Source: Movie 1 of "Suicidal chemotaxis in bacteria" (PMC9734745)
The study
The authors track surface-attached Pseudomonas aeruginosa in microfluidic devices to ask how stable spatial gradients of antibiotics affect twitching motility, in which pili extend and retract to pull cells over a surface.

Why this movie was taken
It is the basic gradient experiment with the antibiotic ciprofloxacin. Wild-type cells (main strain PAO1) were left to attach to the glass, then kept under steady flow in a dual-inlet channel. Plain tryptone broth (label TB) enters on the upper side; broth with ciprofloxacin at 10 times the minimum inhibitory concentration (label TB + 10 X Cipro) enters on the lower side. Diffusion between the streams sets up a steady gradient across the channel, at right angles to the flow and steepest near the centreline. The field in these experiments lies just downstream of the divider between the inlets. Brightfield imaging, 1 frame per min; cells appear white on black, with no fluorescent marker mentioned. Left panel: whole field, scale bar 100 µm. Right panel: magnified view of the dashed box in the first frame, scale bar 50 µm. The printed clock runs from 0 to 948 min.

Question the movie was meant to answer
How do surface-attached cells move and become distributed over time in a ciprofloxacin gradient, and does their movement have any preferred direction?

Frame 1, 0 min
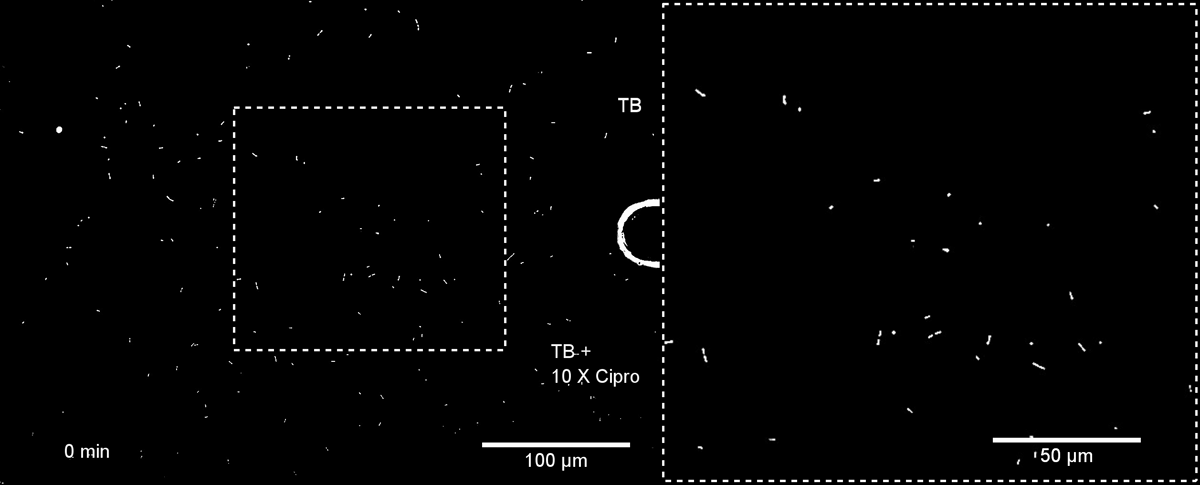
The system is a sparse population of Pseudomonas aeruginosa, rod-shaped bacteria attached to glass and about to live in a stable antibiotic gradient. From other work, these cells twitch by extending type IV pili, mostly from their poles, anchoring the tips and retracting them to drag the body forward. They can reverse by switching the active pole, and the Pil-Chp system lets them bias such movement along some chemical gradients. Ciprofloxacin traps DNA gyrase and topoisomerase IV on DNA, causing breaks; the SOS response then blocks division, so damaged cells often grow into filaments. The experiment asks whether cells move up, down or indifferently to this gradient, which runs across the flow between plain broth and 10× MIC drug, meeting downstream of the divider.

At 0 min the population is still in its founding state: isolated cells, mostly only a few micrometres long, lie on both sides of the centreline, with no microcolonies or long filaments. Local density is uneven, probably from chance attachment. A few cells lie end to end, probably recent sisters, while dot-like cells may be standing on one pole. Rods point in varied directions, so neither flow nor drug has visibly ordered them. Motility and any directional bias cannot be judged from one frame.

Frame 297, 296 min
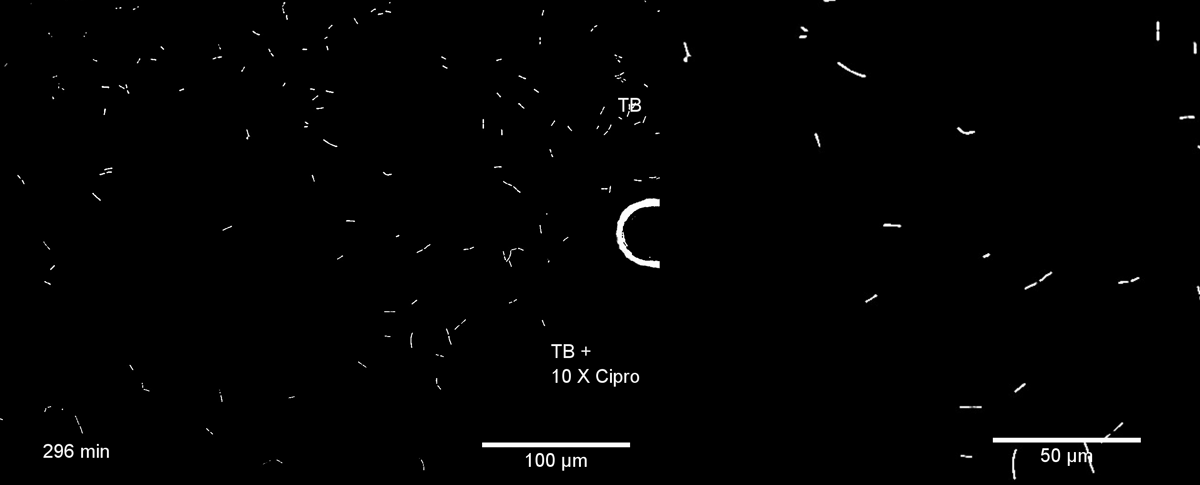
Growth and surface turnover are remaking the population. Attached cells thin out on both sides within the first 12 min or so, to about half, and stay sparse to about 100 min. A loss this early and this even probably reflects detachment under flow more than drug killing. From about 150–200 min numbers recover, most clearly in the plain-broth half, where small clusters now lie. Cells deep in the drug stream also rise a little to about 250 min and then stop increasing, so ciprofloxacin probably lets early elongation and a last division finish before it suppresses net growth.

Many rods near the centreline and just into the drug side are now about 5–10 µm long, some in end-to-end pairs. That suggests growth with septation continuing or recently completed; ciprofloxacin-induced division delay may contribute to the lengthening, but a long curved cell on the broth side means drug exposure need not explain every case.

Most cells change position, consistent with twitching, yet one short rod near the centreline stays put and barely grows from 100 to 296 min. Cells that can be followed go up and down the gradient about equally often and drift slightly downstream, at roughly 0.1–0.3 µm/min, so movement shows no consistent bias yet.

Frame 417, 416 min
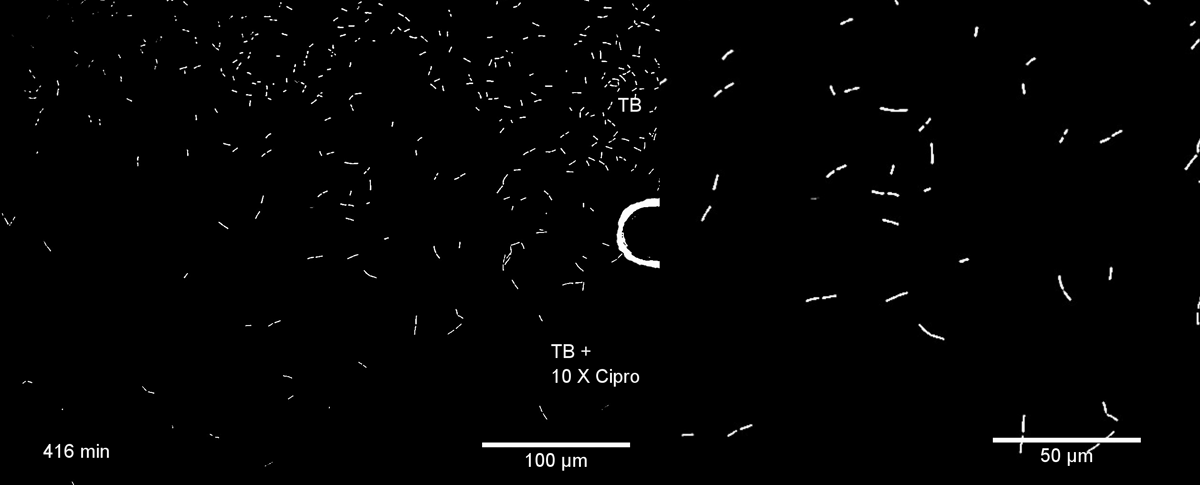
Growth in plain broth now dominates the system, and the first directional bias appears. Attached cells there multiply severalfold, modestly by 316 min and strikingly by 416 min, forming a loose carpet of mostly short rods. Many spaced end-to-end pairs suggest septation is keeping pace with elongation, and the spread of the cells suggests that twitching disperses daughters before they pack into tight microcolonies.

Until about 356 min, cells near the centreline still move toward and away from the drug about equally. From about 356 to 416 min, most of those on its broth side that can be followed and clearly shift do so up the gradient (19 toward, 3 away), at about 0.15 µm/min on average. Known cells in a succinate gradient drift at a similar 0.2 µm/min [PMC11371657], so directed twitching is plausible.

The drug half stays sparse and thins further at depth. Ciprofloxacin is probably blocking productive division there, while some cells detach or leave. Several elongated cells deep in the drug stream hardly move between 296 and 416 min; whether they are alive is unclear. The short rod that seemed immobile starts creeping downstream at about 390 min and has gone some 7 µm by 416 min, so it was still able to move.

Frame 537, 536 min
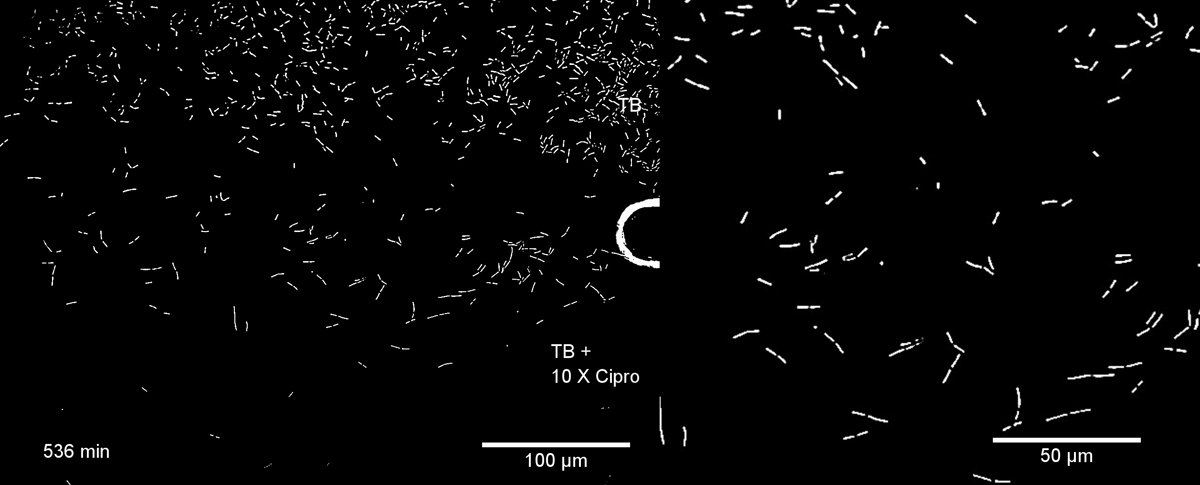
The population is now splitting into two groups, because cells near the centreline move up the gradient. The plain-broth carpet keeps thickening with mostly short, dividing rods. Meanwhile a second group becomes visible by about 460 min and by 536 min reaches from about the centreline to roughly 60 µm into the drug stream, leaving a sparser strip between them on the broth side. It is densest just downstream of the divider.

If ciprofloxacin only slowed division, density should fall steadily with dose. Instead there is a second peak, and cells that can be followed in the strip and on the near drug side move toward the drug far more often than away, by five to one or more, at about 0.2 µm/min. Local growth and uneven detachment could add to the build-up.

Many cells in this band are elongated, often side by side or end to end, consistent with SOS-delayed septation while elongation and some division continue. A long, curved cell about 15 µm into the drug stream near the divider stays put throughout, and a patch of rods gathers around it, so contact with a fixed neighbour may help hold arrivals. Beyond the band, the few deep cells hardly move and do not multiply.

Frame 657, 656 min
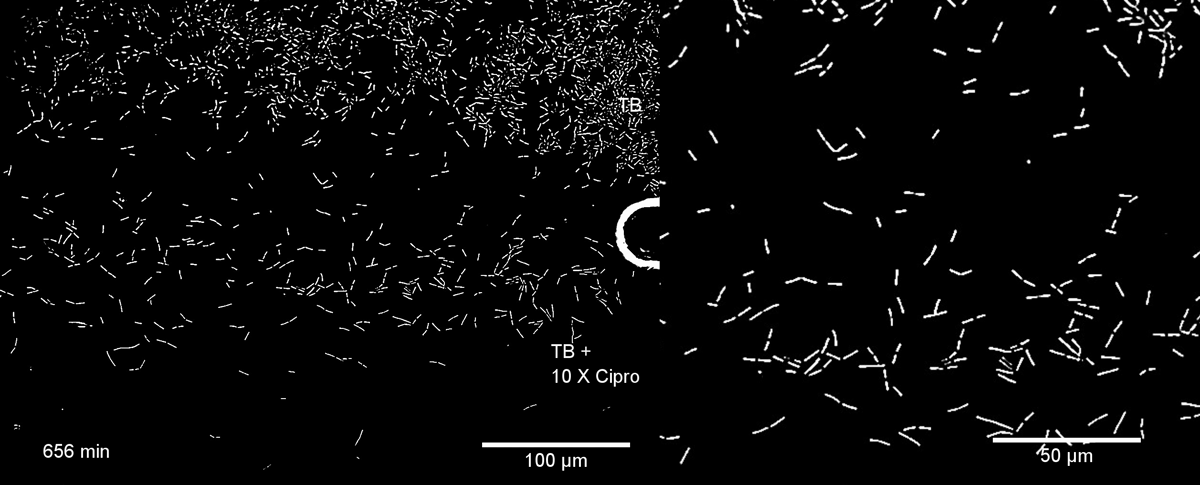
The second population is consolidating inside the drug stream rather than filling in evenly from the broth. Over two hours the cells gathered beyond the centreline more than double in number, fill in downstream from the patch near the divider across the whole field, and concentrate about 30–50 µm into the drug side. The strip toward the broth always holds scattered cells but stays sparse because they keep leaving it up the gradient: of the strip cells that can be followed and clearly shift, about ten go toward the drug for each one that goes away, at 0.2–0.3 µm/min on average.

Local division probably adds to the band: from about 616 min, small groups of short, side-by-side rods appear among the longer, paired cells. Most cells shift between frames and those in the band still move mainly toward higher dose, so exposure has not stopped twitching.

Beyond roughly 80 µm numbers drop sharply, probably where drug stops growth or movement. One long cell aligned with the gradient nevertheless travels deeper, from about 100 to 135 µm into the drug side between 596 and 656 min, roughly 0.6 µm/min; it is isolated enough to be probably the same individual. Broth cells continue packing into a dense carpet.

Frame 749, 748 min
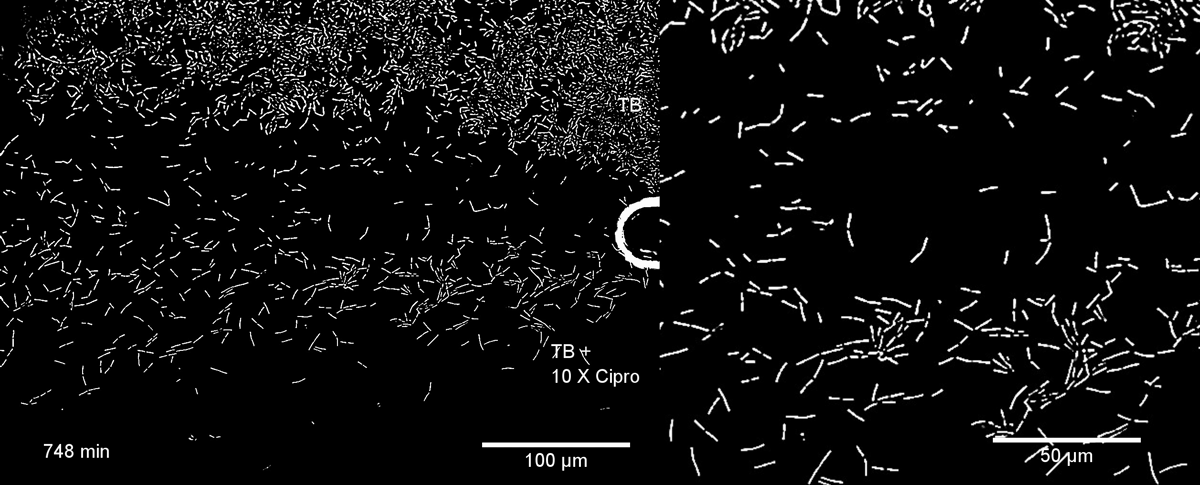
The cells inside the drug stream are now gathering into dense groups, so the band is becoming clustered as well as more populous. These contacts differ in stability. One knot of side-by-side rods seen at 656 min breaks up by 688 min, while a small fan of short rods nearby holds the same spot through the whole interval, so some cells probably act as fixed anchors. From about 702 min new groups form, and by 748 min one holds a few dozen cells, some pointing inward and others trailing in end-to-end streams. It grows from roughly ten cells in about half an hour, probably too fast for division alone, so motile cells are likely joining it. Nearer the divider, a second star of rods converges on one point from about 730 min. Pilus contacts or DNA from lysed cells could help hold them, though neither is visible.

Most rods remain elongated or paired, consistent with slowed but continuing septation. The sparse strip persists near the divider, but farther downstream scattered cells increasingly bridge the two populations. Followed cells in the strip still move toward the drug about nine times as often as away, near 0.2 µm/min, so the carpet is feeding the band. Beyond about 90 µm cells remain scarce, so the drug still limits how far the population becomes established.

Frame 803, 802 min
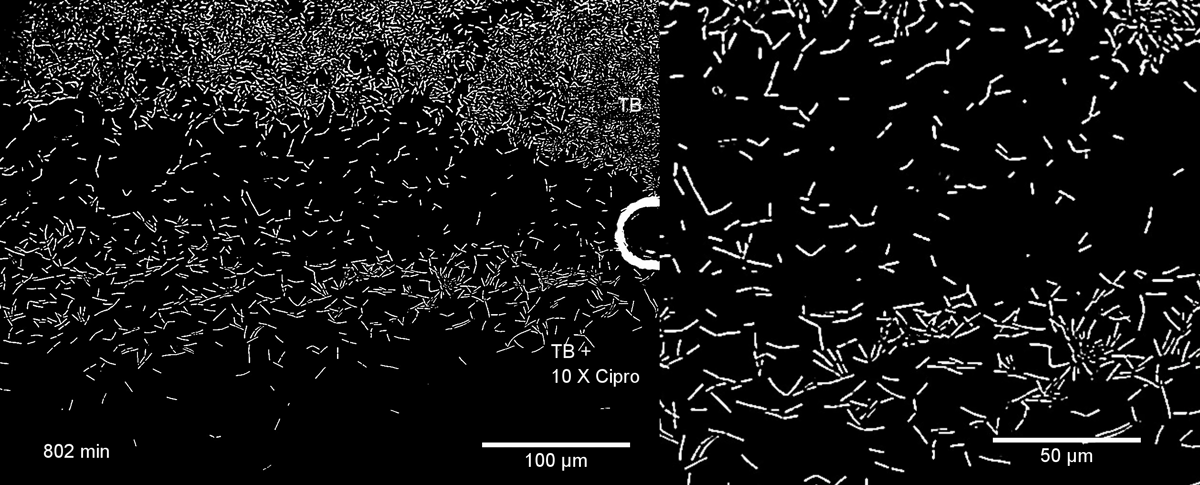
The cells in the drug stream are now joining into a nearly continuous band, and groups within it keep remodelling. The knot seen at 748 min loosens and splits into smaller fans while neighbouring cells crowd together, so it is not a fixed colony growing outward. The group nearer the divider instead keeps its focal point and tightens into a star of inward-pointing rods from about 776 min, persisting to 802 min. Pole-to-pole contacts or pulling by polar pili could create that arrangement, though neither is resolved.

The strip toward the broth gains scattered cells, but their positions change almost completely within about 10 min: fewer than one in ten still lies within about 2 µm of where it was. It behaves as a zone of transit that supplies the band, since cells that can be followed there move toward the drug far more often than away (67 against 4) at about 0.24 µm/min, although the fastest cells are lost and flow-borne arrivals and departures could contribute. Many rods there are kinked pairs, probably sisters hinged at an unfinished or recent septum, so division continues.

The band thickens in place: cells remain scarce beyond about 80–90 µm, consistent with dose limiting growth or movement.

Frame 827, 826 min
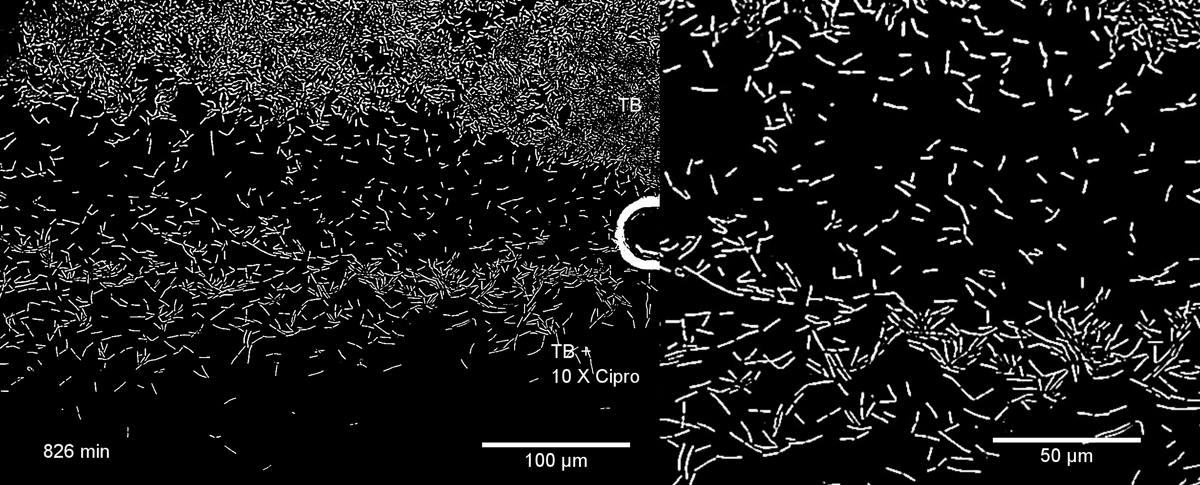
The transit strip is filling while the cells in the drug stream draw together into a connected network. Over 24 min the strip gains cells in its middle and toward the band, by about half in places, but hardly at all next to the carpet. That is probably too fast for division alone, so arrivals from the crowded broth carpet or from the flow likely contribute. Only about a fifth of these cells stay within 2 µm over 4 min; those that can be followed still move mainly toward the drug (42 against 6), about 0.2 µm/min on average. Small loose groups now form among them near the centreline.

Inside the band, the star of inward-pointing rods lasts until about 822 min, then becomes a broader fan around the same point. Neighbouring groups tighten and join it through streams of side-by-side and end-to-end rods, leaving an almost cell-free pocket on their high-drug side. Local gathering, probably by pilus-driven movement and cell contact, thus reshapes the band alongside growth.

The deep edge barely advances: cells beyond 100 µm hardly change in number, although those just short of it increase a little. The filling strip fits continued supply to the band, but also makes the two populations less separate.

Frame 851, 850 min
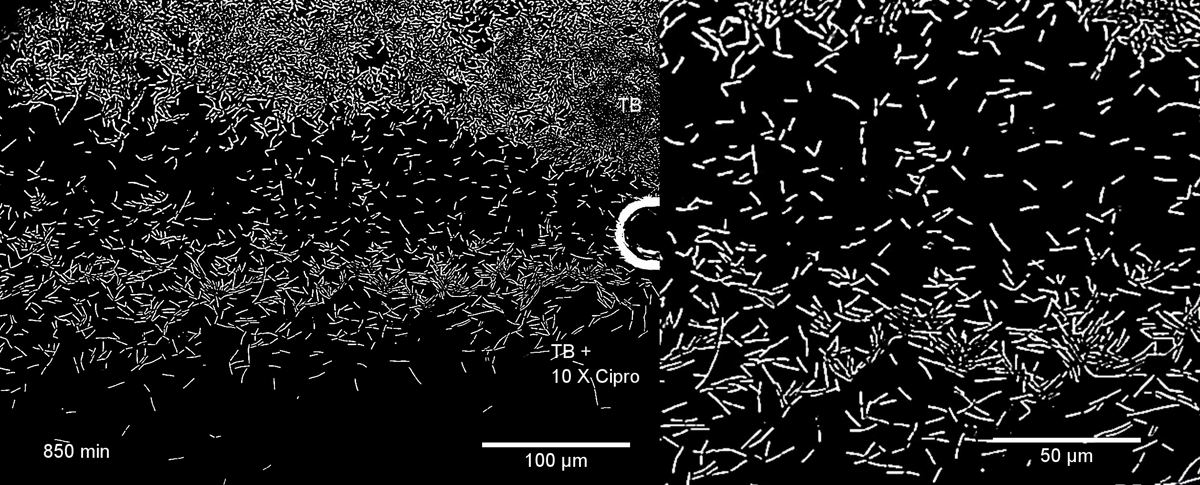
The band inside the drug stream is now broadening, mainly toward the broth, as cells from the transit strip collect along its near edge. That edge was fairly sharp at 826 min; by 850 min it is blurred by loose fans of short rods around the centreline. Continued arrival drives at least part of this, since cells that can be followed in the strip move toward the drug about ten times as often as away (49 against 5), near 0.2 µm/min; local division probably adds, and few cells seem to return.

Near the divider, the fan draws back into a star of inward-pointing rods by about 842 min around the same focal point, so rods loosen and tighten about an attachment that itself lasts. Meanwhile cells enter the empty pocket beside the network and a bay in its deep edge. Thus the band mostly fills gaps at doses already occupied, while regions beyond about 100 µm remain almost empty.

The strip mixes slow and fast cells: a kinked pair and a long curved cell can probably be matched over 4–8 min with little movement, and about a fifth of its cells stay near their place for 4 min, while the rest move on. Growing strip occupancy blurs the two-population pattern without changing the direction of travel.

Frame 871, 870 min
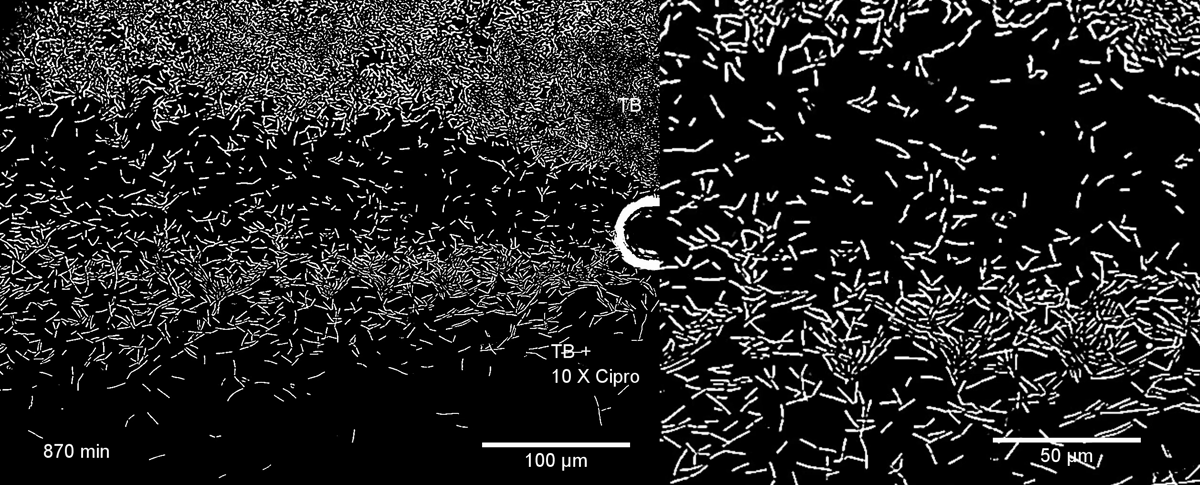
The transit strip keeps carrying cells into the drug stream, and the band's near edge thickens toward the broth. Open gaps come and go within the strip, but it is not draining: coverage rises in its middle and most strongly around the centreline, where rods crowd onto the band, and only the zone next to the carpet stays unchanged. Supply from the broth side therefore still matches or exceeds loss into the band. Of the strip cells that can be followed and clearly shift, 40 go toward the drug and 2 away, averaging about 0.27 µm/min. One long, slightly curved cell can probably be followed throughout: it travels roughly 13–15 µm toward the drug and a similar distance upstream, about 1 µm/min, without an obvious reversal, so flow is not what carries it.

Within the band, loose fans tighten from about 864 min into several wedges of side-by-side rods, some narrowing toward higher drug into end-to-end streams. Neighbouring contacts probably align them. The band's dense part does not reach deeper, but its sparse outer fringe creeps on, with somewhat more cells between 80 and 130 µm than at 850 min, so dose limits establishment more than entry.

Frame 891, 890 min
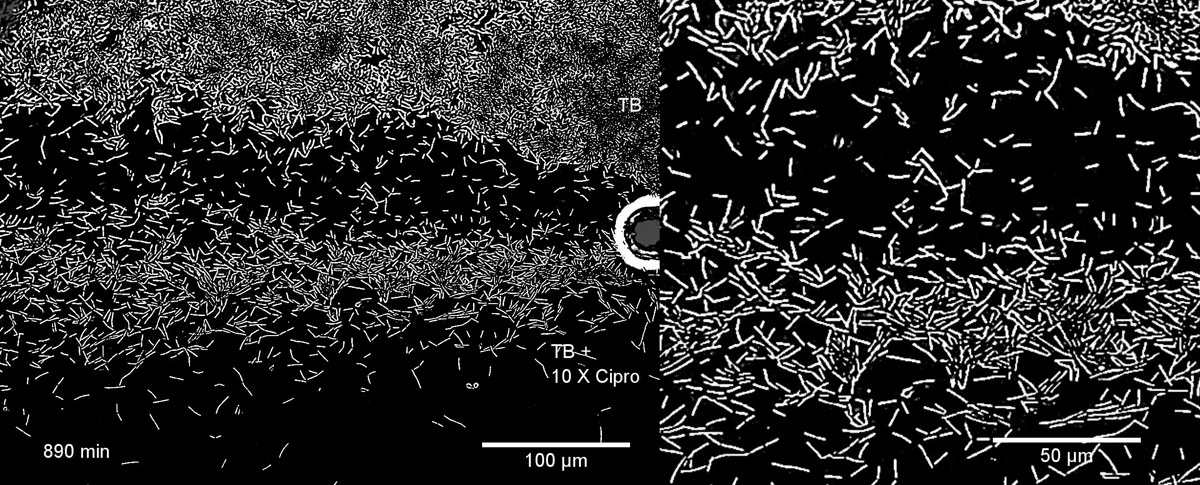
The band inside the drug stream is becoming more continuous as cells fill the spaces between its wedges. A few wedges persist, but many of their neatly aligned rods are now mixed into a crowded sheet, especially downstream along the near edge. Arrivals, local division and rearrangement through neighbour contacts probably all contribute. Crowding also seems to slow net progress: inside the band the drift up the gradient falls to about 0.06 µm/min, about half its earlier rate.

The transit strip stays patchy, with occupancy nearly steady in its middle, so arrivals and departures there are roughly balanced. Cells that can be followed still move mostly toward the drug (40 against 7). Most of its rods change position within 4 min, but a small group of long, angled rods in mid-strip can probably be followed from 880 to 890 min, so some cells pause together on the way. At the carpet edge, a rod chain reaching toward the drug by 888 min may be leaving, or simply lengthening.

Slightly more cells now lie beyond the deep edge, some 100 µm or more into the drug, including a curled one. Cells probably still enter these doses; whether any divide there is not clear.

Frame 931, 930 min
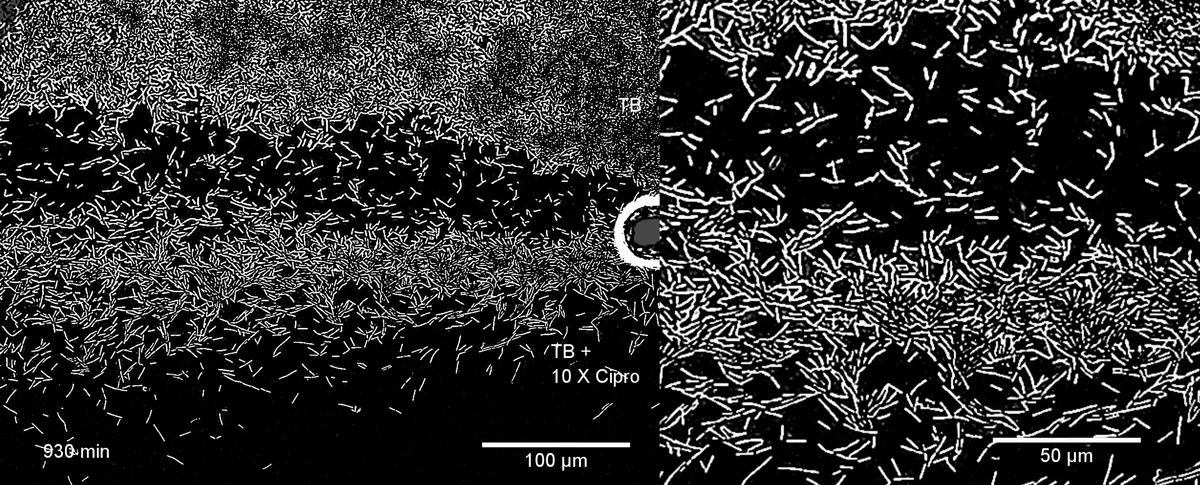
Cells are now crossing the transit strip in loose groups, not only singly. A changing cluster of about ten rods leaves the carpet edge around 890–898 min, spreads into open combs and fans at 904–911 min, and by 918 min lies roughly 25 µm nearer the drug. That is about 1 µm/min, matching the single cell followed earlier and several times the average drift of followed strip cells (about 0.2 µm/min). Members shuffle and cannot all be matched, so recruitment along the way could contribute. It agrees with the strip as a whole, where followed cells move toward the drug about nine times as often as away. By 924 min the group can no longer be told apart from cells gathering at the band's near edge.

These arrivals, plus local division, pack the band and shift its densest part from about 25 µm into the drug stream to within 15 µm of the centreline. Its wedges merge into a dense sheet of mixed orientations, where net movement nearly stops, though one drug-side pocket stays open. On the deep flank, 50–90 µm in, cells still advance to higher dose. Beyond it more scattered cells appear downstream by 930 min, so cells are entering higher doses. They form no clusters there, and whether they can grow is unclear.

